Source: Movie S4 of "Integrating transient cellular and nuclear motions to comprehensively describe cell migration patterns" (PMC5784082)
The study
The authors film single cultured cells together with their nuclei, measure the minute-by-minute displacement of the cell centroid and of the nuclear centroid along the same direction, and ask whether the paired values can describe how different cell types migrate.

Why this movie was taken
It is one of five example movies of NIH 3T3 mouse fibroblasts, each chosen to show a typical mode of migratory activity. No drug or knockdown is mentioned for it. The cell is on fibronectin-coated glass, imaged with a 20x objective. Two simultaneous recordings are overlaid in one panel: red fluorescent protein (RFP) fills the cell, and Hoechst 33342 labels the nucleus. In this file the cell body appears magenta and the nucleus is the paler, whitish area; the paper does not state the display colours. The supplement gives 1-min intervals over 20 min, but the file has 149 frames, so the time per video frame is unsure. No clock or scale bar is stated.

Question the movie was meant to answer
How does the cell outline change, where and in which direction, and how does the nucleus move relative to the cell meanwhile?

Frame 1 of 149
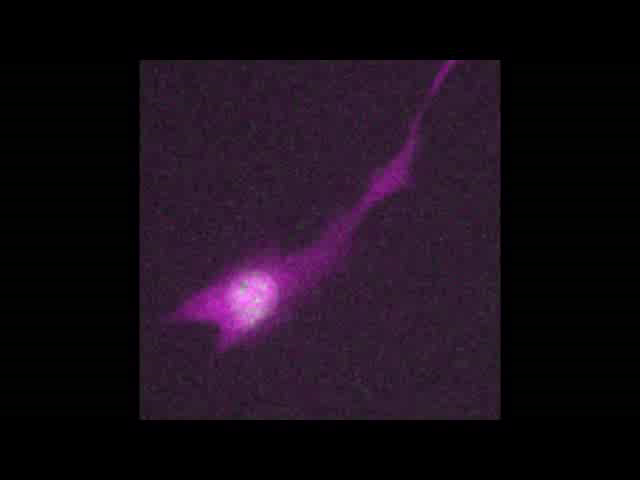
This NIH 3T3 fibroblast crawls by gripping fibronectin through integrin adhesions: actin polymerization pushes its edge outward, while actomyosin contraction pulls on the adhesions and draws weakly held regions in. The nucleus is mechanically tied to this machinery, in other fibroblasts through LINC complexes joining its envelope to actin and microtubules, so it can be pulled or pushed as the cell changes shape. The experiment asks whether nucleus and cell shift together, or whether one moves while the other lags.

At the start the cell is strongly elongated and asymmetric. The Hoechst-labelled nucleus, compact and slightly oval, sits close to a short, forked end, while the RFP-filled cytoplasm tapers the other way into a long, thin process that swells locally before leaving the field. RFP is brightest around the nucleus, probably because the cell is thickest there. The fork's two pointed tips, with a concave edge between them, suggest two anchored sites with membrane under tension between them. The long process resembles an unretracted tail, which would make the forked end the front, but a single frame cannot establish direction: the fork could equally be a retracting rear, and the swelling a small protrusive site.

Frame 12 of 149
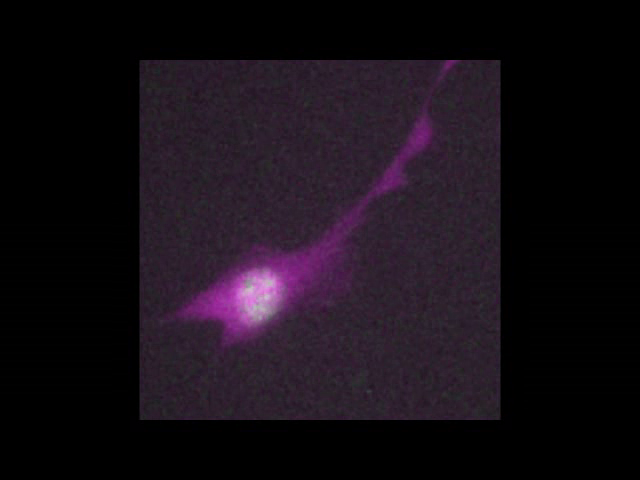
The fibroblast is starting a new protrusion on its flank, between the nucleus and the long process, while its forked end gains no ground. A very faint RFP skirt appears there and widens into a low, rounded haze hugging the cone. Its dimness suggests a thin lamellipodium holding little cytoplasm, probably pushed out by branched actin. On the opposite flank, beside the nucleus, a much smaller bump sharpens, so this could still be one of several tentative protrusions.

The long process is also being remodelled. At first it had one swelling; now a second, more distal one stands out with a blunt, one-sided edge, the original has narrowed to a small spur, and the shaft beyond them has thinned. This fits cytoplasm moving outward, or local actin-driven widening; RFP fills the cytoplasm and cannot separate the two.

At the fork, the longer tip holds its place, probably anchored by adhesions, while the shorter one draws in slightly. The nucleus drifts toward the process by roughly a tenth of its width without obvious deformation, perhaps pulled by actomyosin or carried with the perinuclear cytoplasm. Together these changes weaken the reading of the fork as an advancing front.

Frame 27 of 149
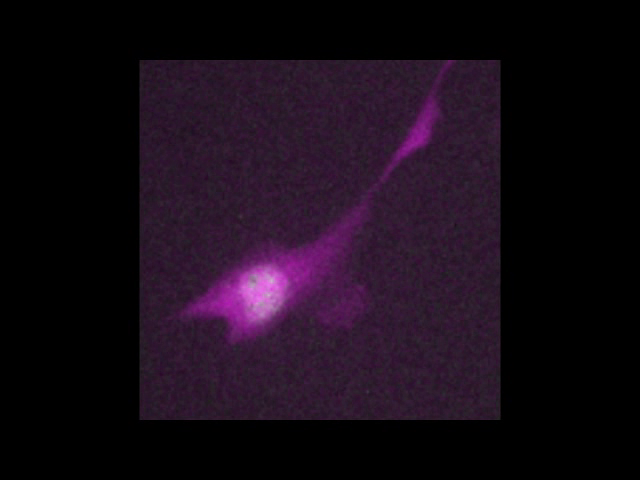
The fibroblast is spreading the protrusion on its flank, between the nucleus and the long process, while the fork becomes a withdrawing end. The faint RFP haze there has grown steadily into a broad, rounded fan reaching outward, whereas the small bump on the opposite flank smooths out, so the cell has settled on one side. The fan's dimness still suggests a thin lamellipodium, probably driven by Rac and Arp2/3-dependent branched actin. Its outer part is brighter than the strip joining it to the body, which may mean a thickened, ruffling margin.

Both fork tips now draw in, including the longer one that had seemed anchored, so the fork looks more like a rear, probably pulled in by actomyosin as adhesions release. Along the process, the inner spur flattens away and the outer swelling lengthens outward, leaving a thin neck; cytoplasm moving outward would fit.

The nucleus shifts again by about a tenth of its width, away from the fork and without clear deformation. Its small shift accompanies the fork's retraction, while the fan advances well ahead of it.

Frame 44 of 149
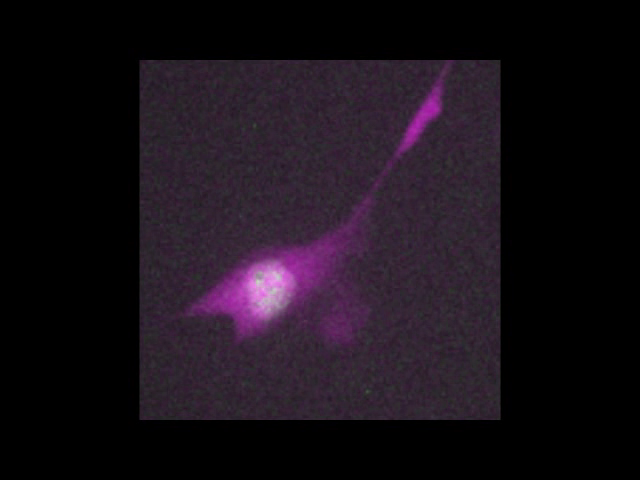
The fibroblast is pushing its flank protrusion farther out while withdrawing cytoplasm from the base of the long process. The fan changes little at first, then its margin reaches nearly half a nuclear width farther from the flank. RFP gathers in its outer part, but the strip joining it to the body stays as dim as before. That pattern suggests a thickened or ruffling margin at the end of a still thin sheet, rather than cytoplasm already filling the fan from the body. Adhesions beneath the outer part would help it hold its ground, though nothing here reports them.

The cone at the root of the process narrows, leaving a longer, straighter neck, as expected if it is under tension. Beyond it, the swelling becomes slimmer and brighter, and its blunt shoulder shifts outward, away from the nucleus. That favours a packet of cytoplasm travelling along the process over a fixed protrusion, though local remodelling could look similar.

The fork's shorter tip draws in again; the longer one retreats slightly, trailing a faint thread that may be a retraction fibre. The nucleus moves another tenth or so of its width away from the fork, still rounded, so it follows the rear's withdrawal more than the fan's direction.

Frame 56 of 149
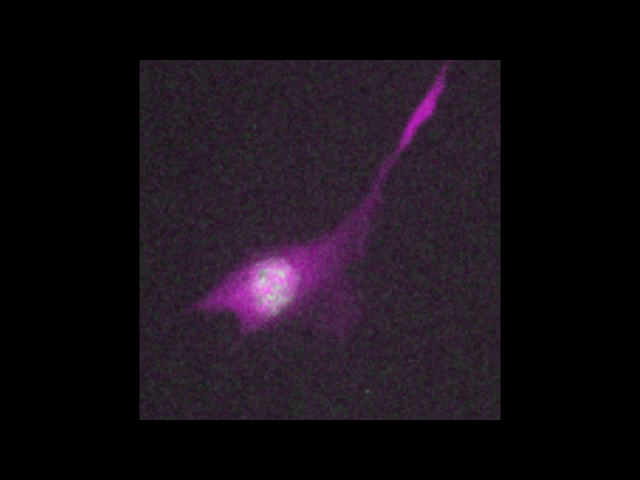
The fibroblast is shifting its protrusive activity along the flank, from the fan toward the root of the long process. The fan's bright outer part fades and its margin draws in slightly, leaving a thin, angular sheet, while the strip nearer the body brightens a little. A ruffle or thickened margin may have flattened, or cytoplasm may have drained back toward the body. Meanwhile a faint veil spreads on the same side of the cone, which widens and climbs into the neck, reversing the earlier narrowing. Its dim RFP suggests another thin lamellipodium, probably built by branched actin.

The distal swelling slims, and its shoulder flattens and shifts slightly back toward the body while the stretch beyond thickens. This weakens the idea of a packet moving steadily outward and fits local redistribution.

Both fork tips keep withdrawing, probably through actomyosin contraction. The nucleus advances roughly another tenth of its width toward the process, still rounded, so it keeps following the retracting rear without turning toward the fan.

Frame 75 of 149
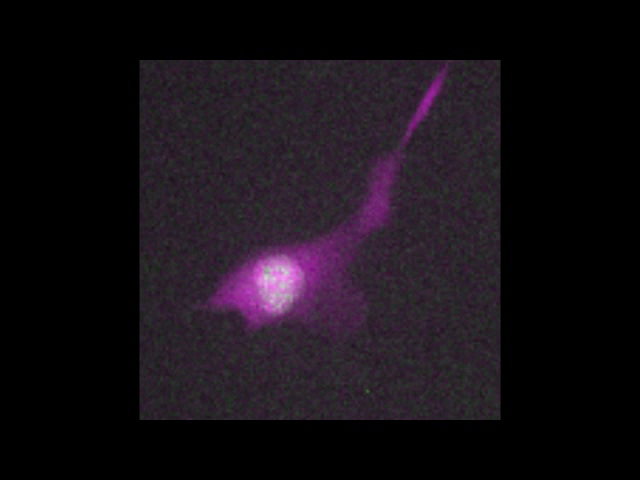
The fibroblast is turning the thin neck of its long process into a broad, cytoplasm-filled arm, so its strongest activity has moved from the flank out along the process. Two widenings form on opposite sides of the neck: one just inside the distal swelling, the other at the end of the cone. A pinch separates them at first, then fills until they join. Meanwhile the distal swelling slims and dims, and the veil beside the cone narrows. Cytoplasm probably enters the neck from both directions, while the opposite-sided bulges suggest local actin-driven protrusion making room for it. RFP cannot prove either. This filling weakens the early view of the process as an unretracted tail under simple tension.

The fan persists, its outer margin shifting slightly outward as its lower point retracts, so it has not been abandoned. The fork's longer tip withdraws, leaving a faint thread, probably a retraction fibre. The nucleus advances about another tenth of its width toward the process, lagging far behind this remodelling.

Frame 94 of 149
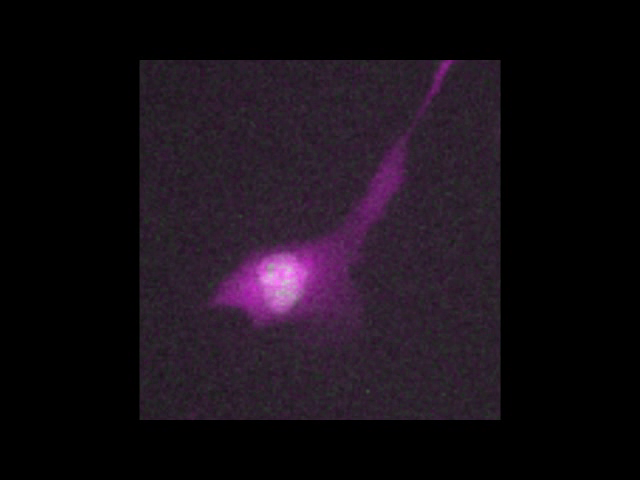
The fibroblast is sending the swollen part of its process outward rather than keeping the broad arm it had just filled. The two opposing bulges flatten into one slim spindle. Its fullest part slides away from the nucleus by a little over half a nuclear width, while its outer end advances only about a fifth of one, so the swelling stretches and empties from its inner side. The older distal swelling also moves on, partly leaving the field, with a thin shaft between the two. My previous reading of a lasting arm was therefore premature, and the idea of travelling packets regains support. In cultured neurons, Rac-rich actin waves travel out along neurites, widening the shaft and raising its cytoplasmic volume (PMC4805541); something similar may operate here, although RFP cannot distinguish this from cytoplasm squeezed outward by tension.

The fan's margin gains little ground, but RFP rises clearly in its base, so cytoplasm from the body is filling the sheet behind a nearly fixed edge. The fork's tips draw in slightly and the longer one's trailing thread is lost from view, consistent with continued rear release. The nucleus advances less than a tenth of its width; a dark spot inside it, probably a nucleolus, keeps its relative place, suggesting translation without obvious rotation.

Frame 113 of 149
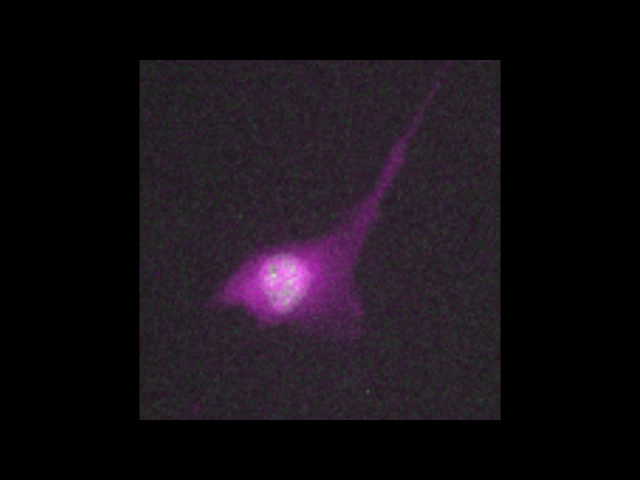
The fibroblast is draining and thinning its process while rebuilding the cone at its root. The spindle narrows steadily in place, its outward shoulder almost stationary, and the shaft beyond becomes thin and dim. Because the cell body stays bright, this reflects less cytoplasm rather than bleaching. The stalled shoulder weakens my travelling-packet reading for this swelling; cytoplasm could have left in either direction, perhaps squeezed out by cortical tension. Late in the interval, a faint veil climbs from the cone onto the neck, opposite the fan, probably a new actin-driven protrusion that could seed another swelling.

The fan gains RFP and a sharper corner, with a smooth concave edge toward the process. That shape suggests an adhesion-anchored corner with contractile cortex between it and the process, rather than a freely advancing lamellipodium.

At the fork, cytoplasm draws back from the longer tip, leaving a faint thread, and the shorter tip retracts slightly. The nucleus creeps less than a tenth of its width away from the fork, still without obvious rotation.

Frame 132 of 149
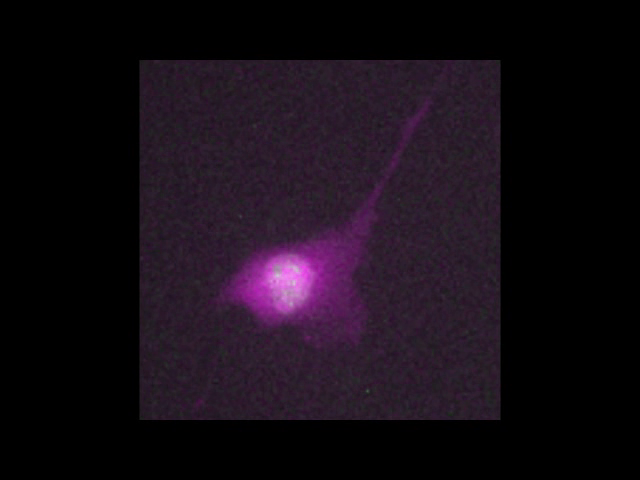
The fibroblast keeps thinning its process while reopening the fan. The stalled spindle fades in place, and a separate slim thickening brightens nearly a nuclear width farther out, with a long narrow stretch behind it. No swelling is seen to slide between the two positions. The cell may have passed cytoplasm outward through the thin shaft, or refilled a new site locally; either fits better than one intact packet moving along.

The veil at the process root spreads on both sides of the neck, then draws in to leave a small, one-sided swelling. This fits a brief actin-driven protrusion whose cytoplasm was partly kept, and may seed another swelling.

The fan holds back at first, then its thin margin advances away from the body and broadens toward the fork, blunting the sharp corner. Renewed branched-actin growth would explain this, so that corner was not a lasting contractile anchor.

The fork's longer tip withdraws slightly. The nucleus shifts a little under a tenth of its width away from it, the nucleolus-like spot keeping its place. Its heading no longer leans toward the process as it did at first but points between process and fan, so it still translates slowly without obvious rotation.

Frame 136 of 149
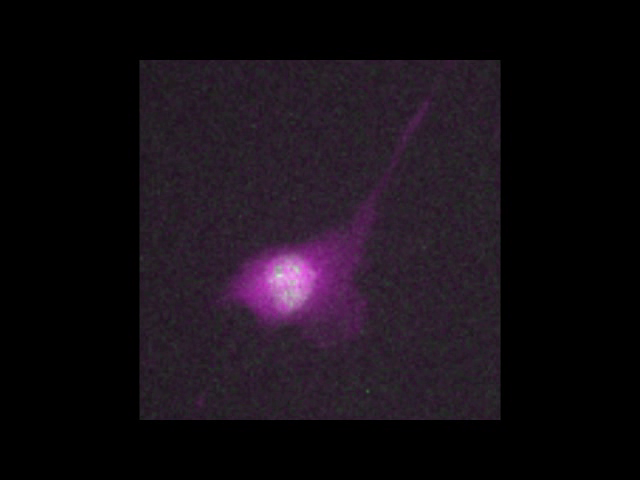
The fibroblast is reshaping the fan's edge rather than launching it farther outward. The fan's two lower points are smoothing into a rounded lobe: the corner facing away from the body draws in, while the margin between the points fills out slightly and the side facing the process bulges. Actin polymerization probably continues along much of this margin as the cortex or membrane tension pulls in the corners. This supports renewed lamellipodial activity, though the fan gains little net ground.

At the process root, the one-sided swelling flattens and lengthens a little up the neck. This is compatible with cytoplasm starting outward, but the shift is too small to establish a new travelling packet. RFP dims across the cell body as well as the process, so the process's fading cannot be read simply as lost cytoplasm.

The fork's longer tip draws in slightly. The nucleus barely moves, and its nucleolus-like spot keeps its place, so edge remodelling here proceeds almost without nuclear displacement.

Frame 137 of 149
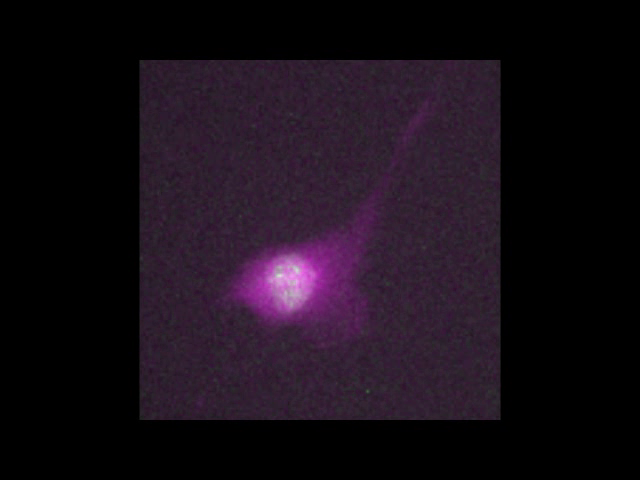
The fibroblast shows no change of its own over this single-frame step. The fan keeps its rounded lobe, the process its slim far thickening and its root swelling, and the fork its longer tip. The edges of the process and root swelling look softer and slightly displaced, but this frame is a cross-fade between two recorded images, so the softening is two superimposed outlines and cannot be read as cytoplasm creeping outward.

RFP also looks fainter along the process and fan while the background rises, so the lower contrast reflects imaging rather than cytoplasm draining from these thin regions.

The nucleus stays in place, its bright Hoechst spots, probably dense chromatin, keeping their arrangement, so it neither translates nor rotates measurably. Rear withdrawal and nuclear advance have been slow throughout, so stillness here means only that neither made a sudden jump, not that the cell has stopped migrating.

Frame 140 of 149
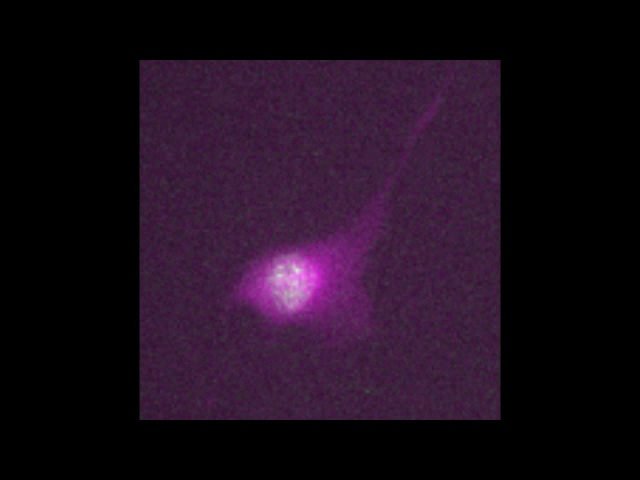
The fibroblast itself scarcely changes here, and its apparent forward surge of cytoplasm is not a cell movement. The fork's longer tip, the process-facing edge of the fan, the root swelling and the far thickening all seem to move the same way by a sixth to a fifth of a nuclear width. The nucleolus-like dark spot in the RFP image moves with them, as does an isolated speck outside the cell, yet the Hoechst-labelled chromatin stays where it was. A nucleolus cannot leave its chromatin behind, so the whole RFP image has slipped against the Hoechst image. The brightening on the process side of the nucleus and dimming on the fork side follow from the same slip.

Allowing for it, the fork tip holds, the root swelling and far thickening stay in place, and the fan keeps much the same outline. Its lower edge is harder to judge because the background rises and the cell's RFP contrast falls.

The nucleus moves by only a few hundredths of its width, if at all, and its chromatin spots keep their arrangement. This interval therefore gives no evidence that cytoplasm runs ahead of the nucleus.

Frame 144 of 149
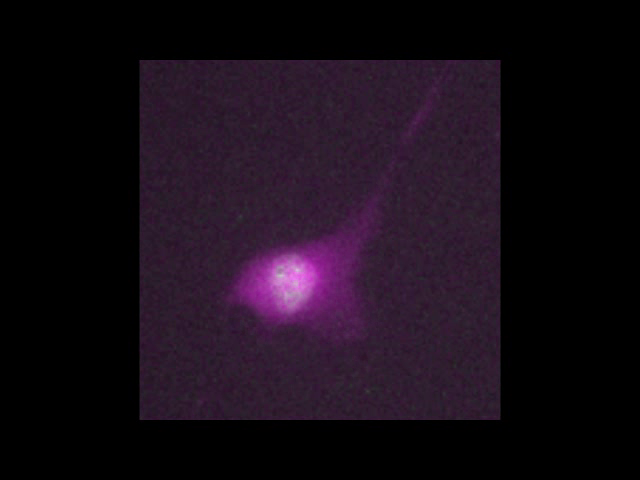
The fibroblast keeps its shape while the RFP image slides back toward its proper place over the nucleus. The fork tip, root swelling, far thickening and process-facing edge of the fan all appear to retreat together, and RFP fades on the process side of the nucleus as it strengthens toward the fork. This common shift undoes the previous one, and the background falls back with it, so it reports realignment of the two recordings rather than cytoplasm returning to the rear. It says nothing about cortical tension or contraction. The frame also still superimposes two recorded images, which softens every edge and leaves no reliable measure of small changes in the fan or the process.

The nucleus stays essentially in place in the Hoechst signal, its chromatin spots keeping their arrangement. The cell has paused or moves too slowly to register over so short an interval, in keeping with the small nuclear steps seen since the fan reopened.

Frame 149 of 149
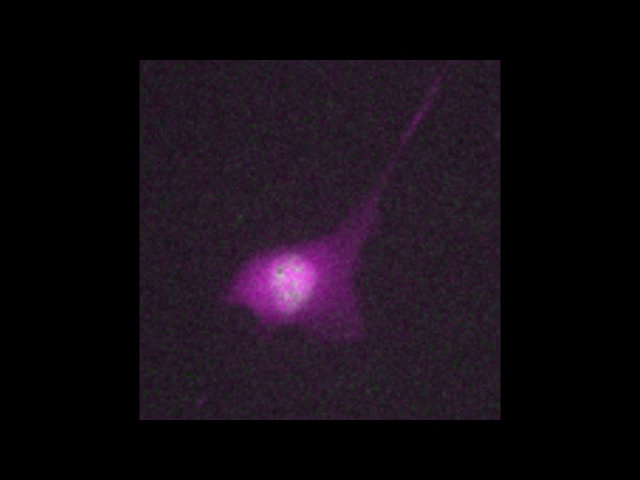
The fibroblast ends with its flank fan still spread, its process slender and its rear drawn up close behind the nucleus. With RFP and Hoechst back in register, the fork's longer tip lies about where it did before the two recordings slipped apart, so the seeming extension was not real. The fan has changed modestly: its rounded lobe has squared off, leaving a sharper outer corner and a straighter, slightly concave edge toward the process. This fits a margin whose growth has paused while cortical tension straightens the edge between held points. The last few frames repeat one recorded image, so their stillness says nothing about the cell.

The nucleus and its chromatin spots stay in place. Over the whole movie it has crept away from the retracting fork by about four-fifths of its width, with no more than a slight turn. Its outline still looks rounded, so it has been moved rather than squeezed. That loose coupling to edge activity probably reflects rear contraction and slow cytoskeletal pulling, which this movie cannot separate.

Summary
This NIH 3T3 fibroblast probably moves by pushing its edge out with actin, gripping fibronectin and contracting its rear. It starts bipolar, with the nucleus near a short forked end and a long process opposite (frame 1). A thin fan, probably a lamellipodium, begins on one flank by frame 12, spreads by 27 as both fork tips begin withdrawing, and reaches its full extent near 44. Its bright outer part then fades (56), but cytoplasm fills its base steadily (75-132) behind a margin that changes shape more than it advances: cornered (113), lobed (132-137), squared again (149). Meanwhile swellings form, shift and fade along the process, leaving it slender and dim. The nucleus creeps away from the fork throughout. The brief forward-and-back shift around frame 140 is an RFP image slipping against the Hoechst image, not cell movement. The file cross-fades about 32 recorded images, each roughly 4.7 video frames apart. At the stated one-minute interval that is about 31 min, with frame 44 near 9 min and 113 near 24; if it spans 20 min, images are about 40 s apart.

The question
Largely answered in direction and relative distance. The fork retracts toward the nucleus, each tip by about one nuclear width (frames 1, 44, 113, 149). The flank extends sideways as the fan by about one nuclear width, mostly before frame 44; the supplement calls this mode side protrusion. The process remodels along its length and thins. The nucleus moves about four-fifths of its width away from the fork, mostly before frame 113, turning less than about ten degrees. Its path first leans toward the process and later bends to point between process and fan. It broadly matches rear withdrawal, moves a little less than the fork tips, and does not follow each fan or process change. Uncertain timing, no scale bar and a process leaving the field prevent reliable speeds or a whole-cell centroid.

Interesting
First, swellings recur along the process (frames 12, 44, 75, 94, 132). Some shift outward (75-94), while another fades in place as a separate one brightens ahead (113-132). They could be travelling cytoplasm, actin waves like those that widen neurites (PMC4805541), or successive local protrusions. I am confident they recur, unsure that they travel. Labelled actin with a photoactivated cytoplasmic marker, filmed every few seconds with the whole process in view, would separate these.

Second, nuclear advance accompanies rear withdrawal and looks insensitive to brief fan changes. Rear contraction may push the nucleus, or LINC-linked cytoskeleton may pull it. I am moderately confident of the association, not the cause. Local myosin inhibition at the fork, compared with LINC disruption, would test it.

Third, RFP at the fan's base roughly triples between frames 44 and 132, while the process eventually empties and total RFP in the visible cell stays nearly level. This may be a shift from a bipolar shape toward a flank front, through competition for membrane, actin or cytoplasm. I am fairly confident of the filling, but the link to the process is a guess, because the process runs out of view and the advancing body itself brightens the fan's base. Locally activating Rac at the flank, while measuring process volume and membrane tension, would test it.

